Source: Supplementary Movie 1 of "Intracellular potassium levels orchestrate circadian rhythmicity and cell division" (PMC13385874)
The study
The authors alter intracellular potassium in mouse fibroblasts and in the marine alga Ostreococcus tauri, and examine circadian clock gene expression, cell proliferation and the relation between the two.

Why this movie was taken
It is the control for two matching movies of cells given the potassium channel inhibitor 4-AP or caesium chloride. NIH 3T3 mouse fibroblasts, not circadian-synchronised, carry the FUCCI-2A cell cycle reporter: a Cdt1 fragment fused to mKO2 accumulates in G1, and a Geminin fragment, imaged as E2-Crimson, accumulates in S/G2/M. Both label nuclei. The display colours are not stated; yellow is probably Cdt1 and blue probably Geminin. The line also carries Rev-Erbα-Venus, but whether it is displayed is not stated. Cells were plated at about 7% confluency and kept at 37 °C for 36 h before imaging with a 10x objective, one frame every 18 min. Single panel; the printed clock runs from 0.0 to 134.7 h. No scale bar.

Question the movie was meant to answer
How do individual cells progress through the cell cycle, and with what timing, without drug treatment?

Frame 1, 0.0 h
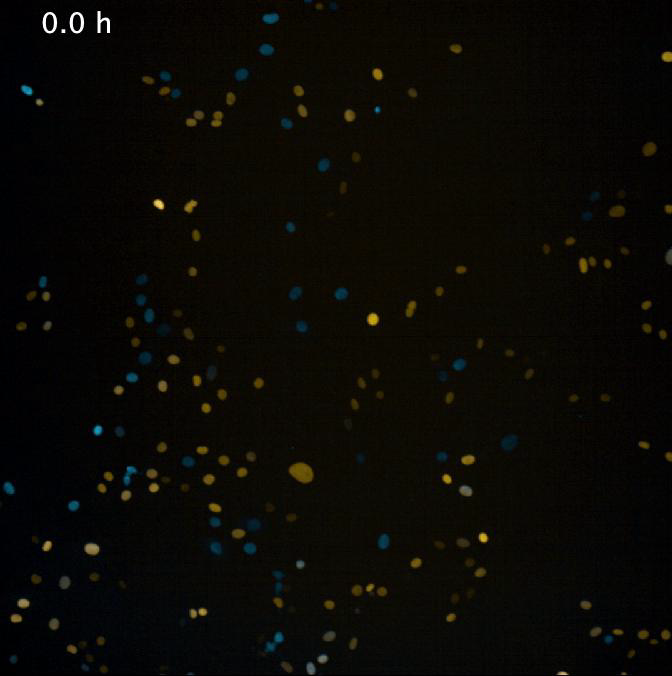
These are NIH 3T3 fibroblasts, adherent, motile mouse cells that divide repeatedly while they have space and growth factors and slow as they crowd. Their FUCCI reporter reads out the two ubiquitin ligases that drive the cycle. In G1, APC/C-Cdh1 destroys the Geminin fragment while the Cdt1 fragment builds up. Once S phase begins, SCF-Skp2 removes Cdt1 and Geminin accumulates until mitosis. Each nucleus should therefore switch from Cdt1 to Geminin, then divide into two daughters that are dim at first. This untreated culture sets the baseline timing against which potassium channel block or caesium will be judged.

The population is now sparse and asynchronous, as expected without synchronisation: Cdt1-positive and Geminin-positive nuclei lie side by side, even within one cluster. If the probable marker assignment is right, most visible cells are in G1 and a substantial minority in S/G2/M. Some nuclei appear to carry both signals, which suggests the G1/S transition, although displayed Venus could contribute. Close pairs of matched Cdt1 nuclei are probably recent sisters, and faint ones may be early in G1. One greatly enlarged Cdt1-positive nucleus is probably polyploid. Wide empty areas leave room to proliferate, but a single frame cannot show phase lengths.

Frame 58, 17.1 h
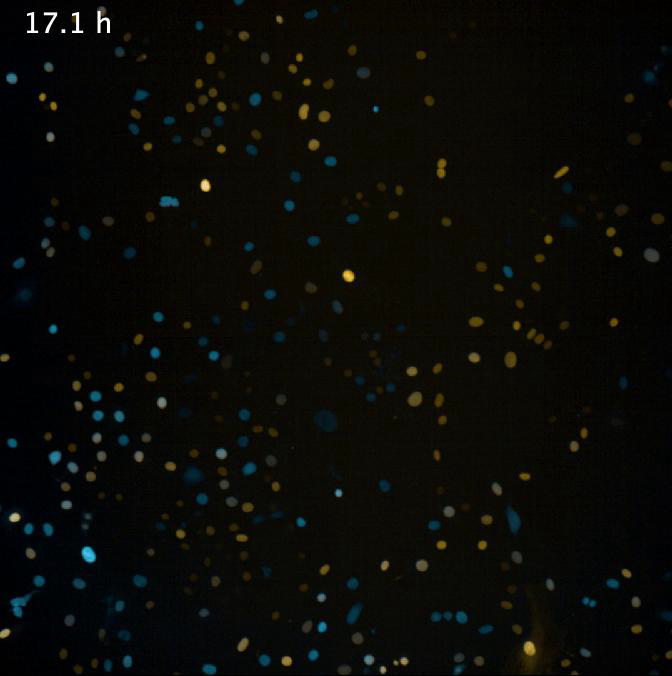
The fibroblasts are cycling and multiplying: nuclei in view rise from about 185 to about 300, they have spread into empty space, and both phases remain mixed, so the population stays unsynchronised.

One large, pale nucleus low in the dense cluster at the left shows the G1/S switch slowly. Its Cdt1 signal falls to about a third over roughly 12 h while Geminin rises, and Geminin keeps brightening to 17.1 h, as expected when SCF-Skp2 removes Cdt1 and APC/C-Cdh1 is off. This order supports the marker assignment. The enlarged nucleus switches more abruptly: Cdt1 falls from about 10.8 to 13.5 h, and Geminin is detectable from then on. Its cell was therefore not permanently arrested in G1 and is probably replicating its excess DNA.

Timing varies. A lobed nucleus changes to Geminin while its brighter neighbour stays Cdt1-positive throughout, probably in a long G1 or quiescent. Elsewhere, Geminin fills cell-shaped outlines, probably mitotic cells whose nuclear envelopes have broken down, and faint Cdt1 nuclei replace early Geminin-positive groups, consistent with division.

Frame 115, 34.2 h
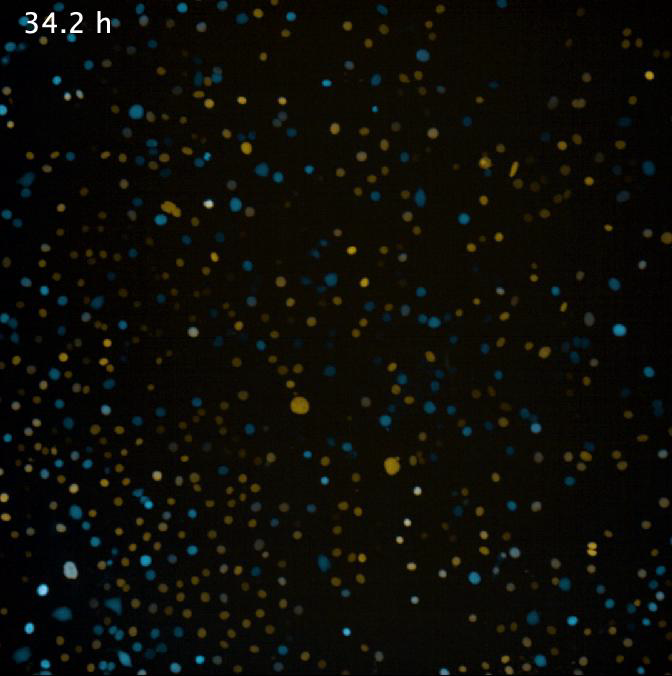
The fibroblasts keep proliferating without synchrony: nuclei in view double from about 300 to 600 in 17 h and fill most gaps, with spread probably aided by migration. About two-fifths are Geminin-dominant at any time, so neither crowding nor a common arrest has stopped cycling.

Three unusual cells show how mitosis can go wrong. The large nucleus in the dense cluster enters mitosis at about 19.5 h, when Geminin fills the cell; at 21.9 h the cell surface blebs as if attempting cytokinesis, then rounds back into one cell. A single lobed Cdt1 nucleus is left by 23 h and gains Geminin again from about 31 h. Cytokinesis therefore failed, probably doubling its ploidy, yet it re-enters S phase. The lobed nucleus does something different: it loses Geminin gradually over about 27–31.5 h as Cdt1 returns, and Geminin never spreads through the cell. It probably reactivated APC/C-Cdh1 without mitosis, an endocycle-like exit.

The enlarged cell does divide. Its envelope breaks down at 20.4 h, about 7 h after its switch, Geminin vanishes at 21.6 h and two faint Cdt1 nuclei appear by 22.5 h, then move apart and brighten. The lobed nucleus's bright neighbour turns pale, perhaps from added Geminin, so my long-G1 or quiescence reading is uncertain.

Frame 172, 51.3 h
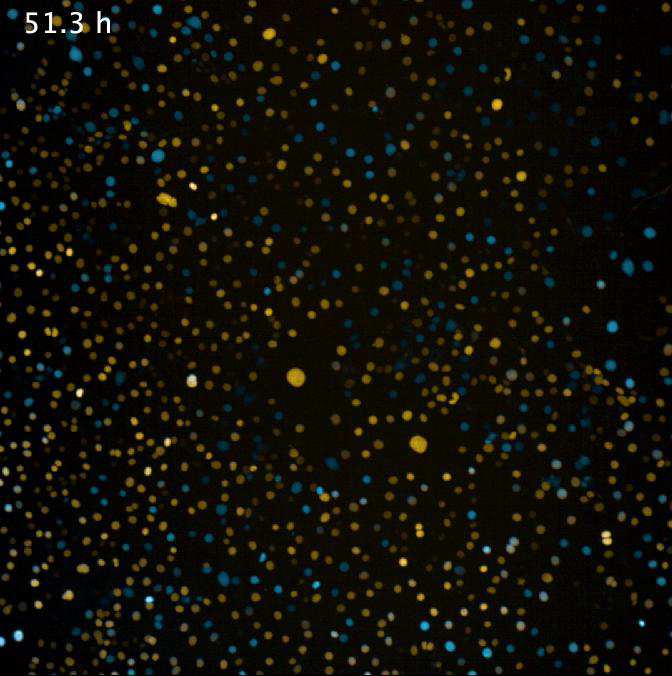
The fibroblasts nearly double again, from about 600 to 1,100 nuclei in view, and now cover nearly the whole field, but the balance is tilting toward G1. In the dense lower-left area the Geminin-dominant share falls from about a half at 40 h to a quarter by 50 h as nuclei become more numerous, so many neighbours passed mitosis within a few hours of one another, a partial synchrony perhaps inherited through related clones. Crowding may also be lengthening G1.

Ordinary nuclei now give the baseline timing. Those followed from switch to mitosis stay Geminin-dominant for about 5–7 h, and daughters born at 15–35 h spend a median of about 7 h from first visible Cdt1 to the next switch. That suggests a fast cycle of very roughly 14 h for those that could be followed; numbers in the field double more slowly, about every 18 h.

The large nucleus that re-entered S phase gains Geminin, rounds up at about 43 h, blebs and divides at 44.1 h. Two lobed Cdt1 daughters persist, so failed cytokinesis did not stop its next cycle. The lobed nucleus's bright neighbour rounds up at about 35.4 h and splits into two compact Cdt1 nuclei by 36.3 h, so it was not quiescent. The two big daughters of the enlarged cell instead stay Cdt1-positive throughout, about 29 h since birth, suggesting prolonged G1 or arrest.

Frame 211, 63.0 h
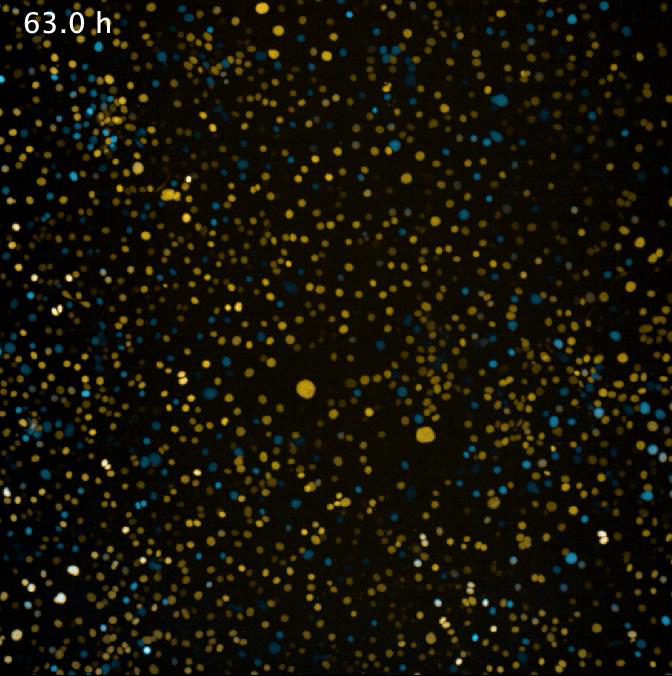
The fibroblasts go on dividing, to about 1,600 nuclei in view, but the balance moves further toward G1: only about a fifth are now Geminin-dominant. In the lower right, many Geminin-positive cells at 51–59 h give way to denser Cdt1 nuclei by 61–63 h, as expected when APC/C-Cdh1 destroys Geminin after mitosis. Crowding is not yet a general block. The tight upper-left cluster, mostly Geminin-positive around 47–48 h, is almost all Cdt1 at 57 h and about a third Geminin again by 63 h. The second wave is weaker and about 15–16 h after the first, as if related neighbours were repeating the cycle loosely together.

Ploidy errors recur. A large Geminin nucleus in the lower right at 57.0 h is replaced by a multilobed Cdt1 cluster by about 58–60 h, probably a failed or multipolar division. The two giant daughters remain Cdt1-positive, now about 41 h after birth, strengthening the case for arrest.

Some cells carry two touching, matched Cdt1 nuclei that have not switched; one lower-right pair has stayed together since the first day. They are probably binucleate cells, or sisters that never separated, held in G1. They look pale mainly as Cdt1 brightens to the top of the display range, so paleness alone does not show Geminin.

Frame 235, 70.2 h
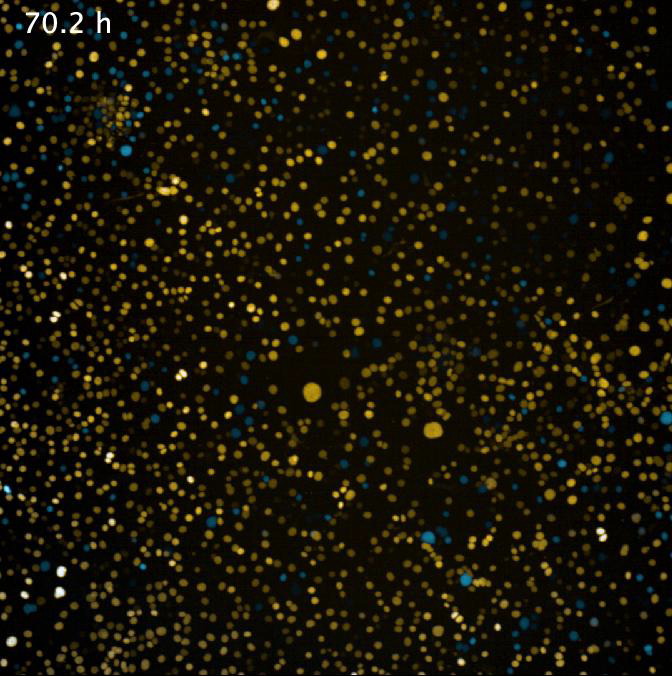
The fibroblasts are now leaving S/G2/M faster than they enter it, so G1 is accumulating. In the left-centre, Geminin nuclei are common at 63–65 h, but by 70 h few remain among more numerous Cdt1 nuclei, so most probably divided and their daughters have not yet re-entered S phase. Newborn nuclei support this: of those born at 32–42 h about three quarters had switched within 10 h, but of those born at 50–58 h only about a quarter. In other fibroblast cultures, crowding and growth-factor depletion prolong G1, partly through CDK inhibitors such as p27; either could act here. The upper-left cluster also drains, more gradually, from about a third Geminin-dominant at 64–66 h to under a quarter by 70 h.

S-phase entry continues. A large nucleus beside that cluster switches from Cdt1 to Geminin at about 65–67 h, and a lower-right group of pale nuclei turns Geminin-positive at 65–67 h, so some pale nuclei were genuinely at G1/S.

The two giant nuclei stay Cdt1-positive, now about 48 h. The paired nuclei, including one left-centre pair that first appeared at about 46.5 h, brighten and whiten without switching, so a prolonged G1 is likelier there than S-phase entry.

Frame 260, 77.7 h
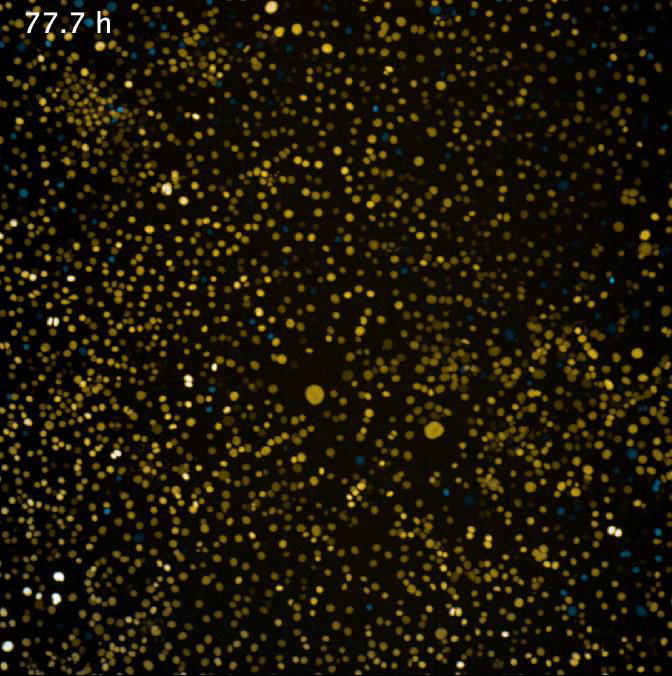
The fibroblasts have nearly emptied S/G2/M, with only about 5% of nuclei still Geminin-dominant, and most of the population is now in G1 or G0, which Cdt1 alone cannot tell apart. Nuclei still rise to about 2,100 in view, so cells are completing division, but few are replacing them in S phase: of nuclei born at 58–66 h only about one in ten switches within 12 h. This decline, in every region, strengthens the case for a density- or growth-factor-dependent restriction-point block over local clonal synchrony alone. Scattered Geminin cells, mainly at the right and upper margins, mean the block is incomplete.

Beside the upper-left cluster, the large nucleus enters mitosis at about 72 h, when its Geminin fills a rounded cell, elongates at 72.9 h and loses Geminin by 73.8 h. Its Geminin phase thus lasted about 6 h, like that of ordinary cells, but I cannot identify its products.

New clumps of tiny Cdt1-positive bodies, including one above centre, are probably micronucleated cells from faulty mitoses, or apoptotic fragments. The giant nuclei remain Cdt1-positive after about 55 h, and the bright pale pairs persist unswitched.

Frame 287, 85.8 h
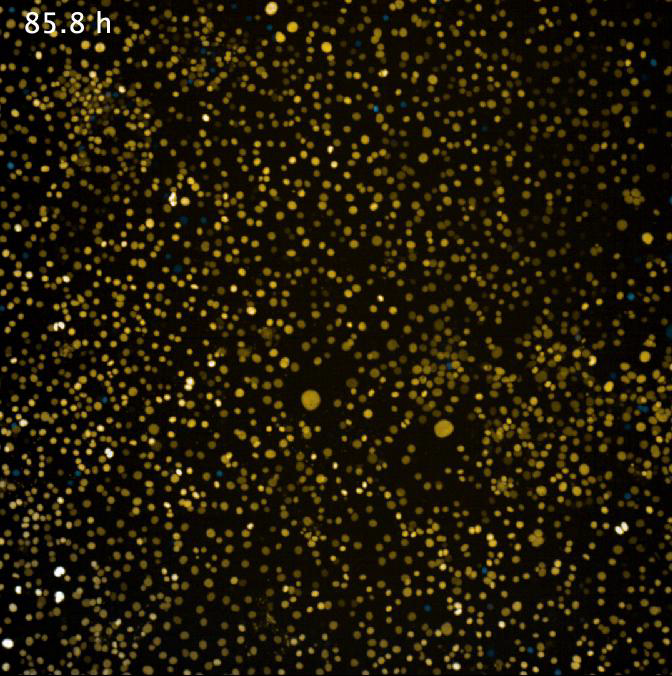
The untreated fibroblasts now stand almost entirely in G1 or G0, and the S/G2/M pool keeps draining: only about 2% of nuclei are still Geminin-dominant. The scattered Geminin nuclei present at 77.7 h, especially along the upper and right margins, have mostly gone by 85.8 h. This interval is longer than the 5–7 h that most tracked cells spent Geminin-dominant, so cells already committed have had time to divide, and the rise to about 2,200 nuclei fits that. Almost no nuclei born after 66 h switch to Geminin, which points to a block before S phase, not in G2. Contact inhibition, depleted growth factors or both could hold Rb active, but the reporter cannot separate them.

A speckled Cdt1-positive clump left of centre at 84.6 h is gone from that spot by 85.8 h, with diffuse patches nearby. This rapid change favours apoptosis over stable micronucleation for that cell. The giant nuclei remain Cdt1-positive after about 64 h and drift slightly farther apart, so those arrested cells appear viable and motile. The bright pale pairs also persist.

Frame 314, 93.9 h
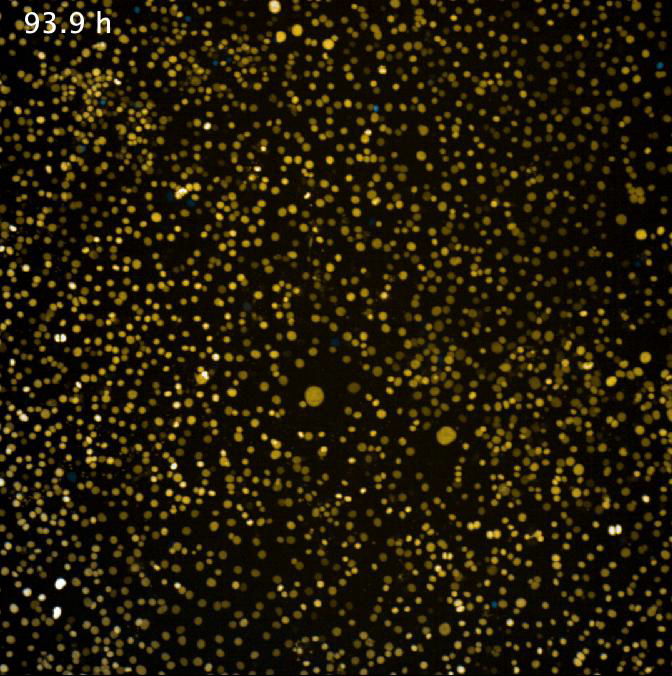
The untreated fibroblasts have settled into a nearly quiescent monolayer. Only a handful of Geminin nuclei remain, and nuclear number levels off at its peak of about 2,200, so proliferation has almost stopped. The cells still move: the tight upper-left and right-hand clusters loosen and nuclei become more evenly spaced, as expected if contact-inhibited fibroblasts keep migrating after their cycle halts. Cdt1 nuclei also keep brightening, as expected when cells stay in G1 or G0 with SCF-Skp2 off. Because Geminin cells do not pile up, the block still looks to lie before S phase. A small fixed Geminin-channel speck at upper centre is only about half a nucleus in area and has been there since the first frame, so it is probably debris and says nothing about the cycle.

Some cells are being lost. Left of centre, diffuse Cdt1-positive patches break into specks at 87–88.5 h and fade by 90 h, probably apoptotic debris. A four-lobed Cdt1-positive nucleus near the right margin instead persists throughout, favouring a stable product of faulty mitosis there. The giant nuclei remain Cdt1-positive after about 72 h, and several bright pale pairs also persist.

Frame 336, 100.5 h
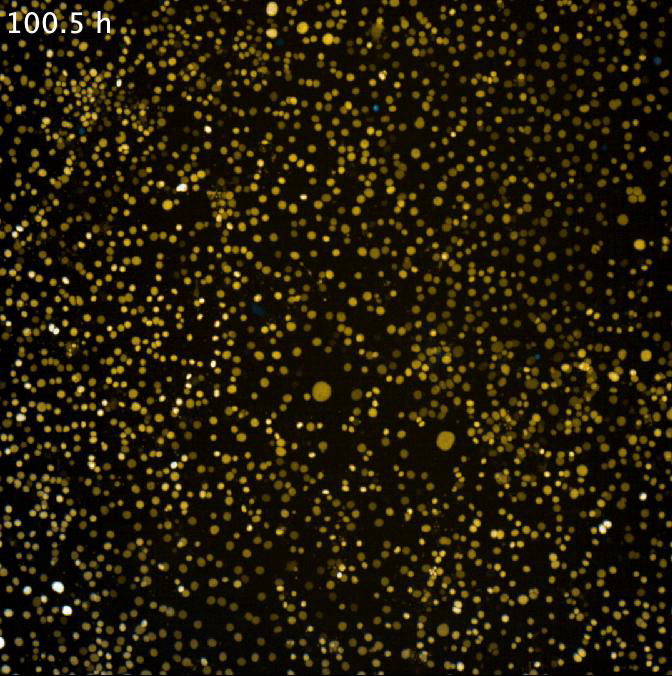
The fibroblasts remain held mostly in G0 or prolonged G1, with fewer than 1% of nuclei Geminin-dominant, and cell number has passed its peak: nuclei in view slip from about 2,250 to about 2,170, so losses now slightly outweigh the remaining divisions. The few committed cells still reach mitosis. One Geminin nucleus left of centre persists for over 6 h, then by 100.5 h its signal fills a larger, elongated outline, as expected after envelope breakdown. A diffuse Geminin cell at lower left loses its signal by 95.1 h, probably on mitotic exit. Both fit a block before S phase.

Cell loss continues. Left of centre, a bright Cdt1-positive clump rounds up at 95.1 h, sheds specks by 96 h and breaks into patches by 97–98 h, probably apoptosis. New speckled clumps appear above it by 98.4 h and farther left by 100.5 h, perhaps dying cells too. The giant nuclei stay Cdt1-positive after about 78 h.

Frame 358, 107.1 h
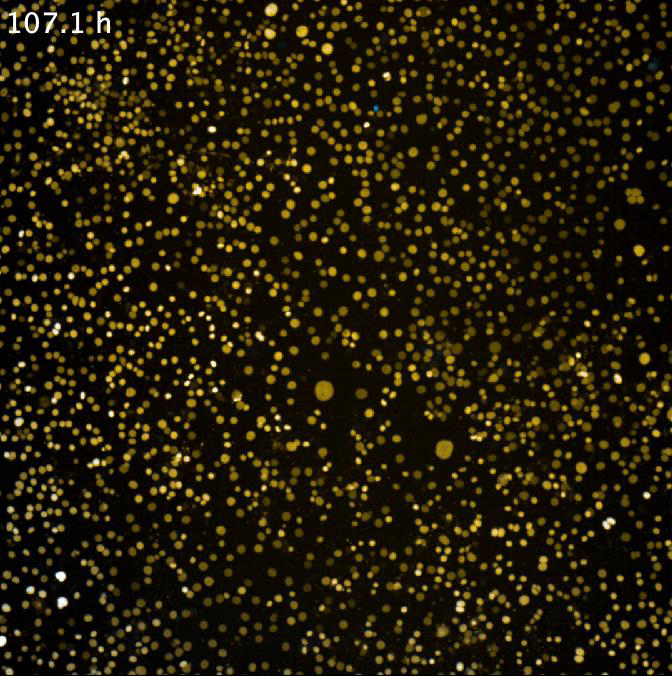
The fibroblasts remain a G0 or prolonged-G1 monolayer, and the last committed cells are leaving S/G2/M almost without replacement. Left of centre, the cell whose Geminin filled an elongated outline at 100.5 h has lost that signal by 101.7 h. This fits rapid APC/C-driven destruction at mitotic exit, although I cannot pick out its daughters. A Geminin nucleus in the upper-left cluster also disappears by 107.1 h. That cluster loosens further, so the arrested cells still rearrange.

Death continues in scattered single cells, and nuclei in view fall to about 2,080 while small debris becomes more abundant. The speckled Cdt1-positive clump farthest left disperses by about 103.8 h, as expected of apoptotic fragments. Fresh speckled bodies near the left-centre at 107.1 h may be the next.

One faint Geminin nucleus near the upper-right margin behaves differently: it loses its round outline from about 103 h and lingers as an irregular patch instead of dividing, so it is probably a stalled or dying cell. The giant nuclei stay Cdt1-positive after about 85 h.

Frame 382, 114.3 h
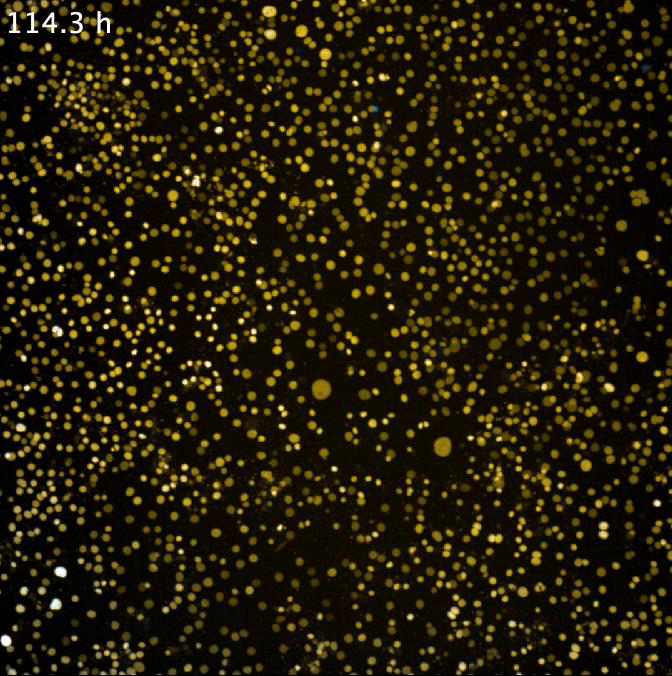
The fibroblasts stay in their G0 or prolonged-G1 state, and the cycle is now almost silent: I see no convincing new switch from Cdt1 to Geminin, and the one cellular Geminin signal clearly left is the faint, irregular patch near the upper-right margin. Division can no longer offset loss, so nuclei in view fall further, from about 2,080 to about 1,970, in step with visible single-cell death. The speckled clump near the left-centre, flagged at 107.1 h as a possible next death, breaks up and is no longer distinct by about 112 h. A diffuse Cdt1-positive body farther left turns speckled at 108.3 h and is gone by 110.7 h, again probably apoptosis. Both fade within a few hours, whereas the multilobed nucleus near the right margin persists as a stable abnormal cell.

Near the first death site, small bright nuclei gather into a loose ring by 113–114 h, perhaps through neighbours rearranging. The giant nuclei remain Cdt1-positive after about 92 h.

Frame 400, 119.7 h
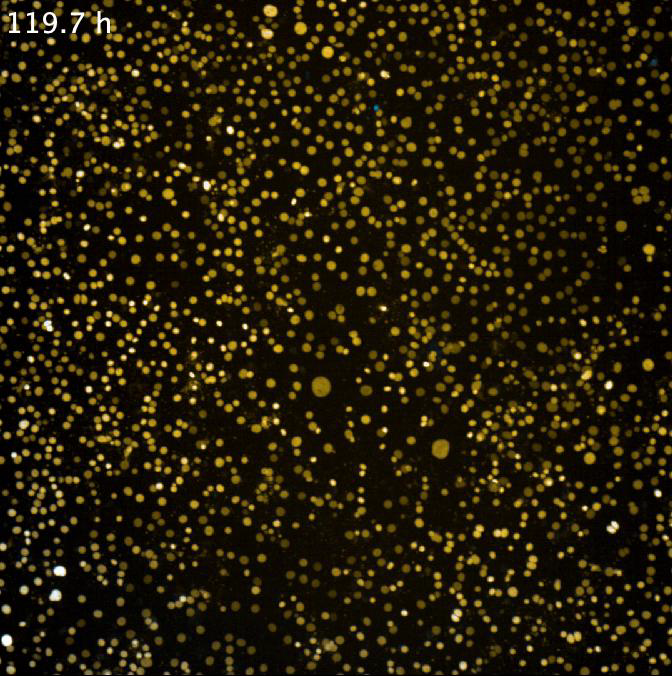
The fibroblasts hold their non-dividing state while the population shrinks. I see no convincing switch from Cdt1 to Geminin, and only the faint, irregular patch near the upper-right margin still carries cellular Geminin, so nothing replaces the cells being lost: nuclei in view fall from about 1,970 to about 1,870. The remaining cells still migrate: the upper-left cluster, still compact at 115–116 h, has largely spread apart by 119.7 h. Fresh specks there suggest that death, as well as migration, thins it.

Cell death shapes the other changes. Left of centre, the loose ring of bright nuclei breaks up from about 116 h, leaving a diffuse, speckled Cdt1 patch by 117–119 h. My earlier reading of neighbours simply rearranging is therefore incomplete; they were probably gathered around one or more dying cells, or some were dying themselves. Above and to its right, another speckled cloud appears by 116.1 h and thins over the next 3–4 h, again probably apoptosis.

The giant nuclei remain Cdt1-positive after about 97 h.

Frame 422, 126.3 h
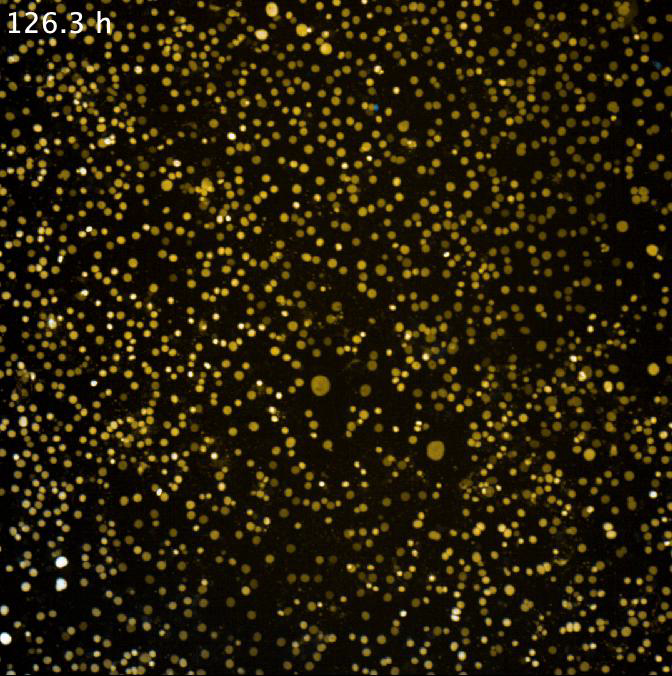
The fibroblasts remain a G0 or prolonged-G1 monolayer, with slow rearrangement and no convincing S-phase entry. Scattered death goes on thinning it: nuclei in view drop to about 1,800, a fifth below their peak. The speckled Cdt1 patch left of centre, in the broken-up ring, has largely dispersed by about 123 h, fitting clearance of apoptotic fragments, though surviving neighbours also shift into the space.

Death probably continues elsewhere. Just above the left giant nucleus, diffuse speckled material appears during this interval. Farther left, a bright pale pair frays into a hazy patch over 122–126 h, so at least one of these long-arrested paired cells is probably dying; the lower-left pair persists intact. The cause is unclear: spent medium, crowding and prolonged light exposure are all possible. A lumpy Cdt1-positive clump that forms in the upper left from about 123 h lies where the old lobed nucleus can be followed, so it is probably that endocycled nucleus with neighbours packed against it.

The giant nuclei remain Cdt1-positive after about 104 h, viable but apparently arrested.

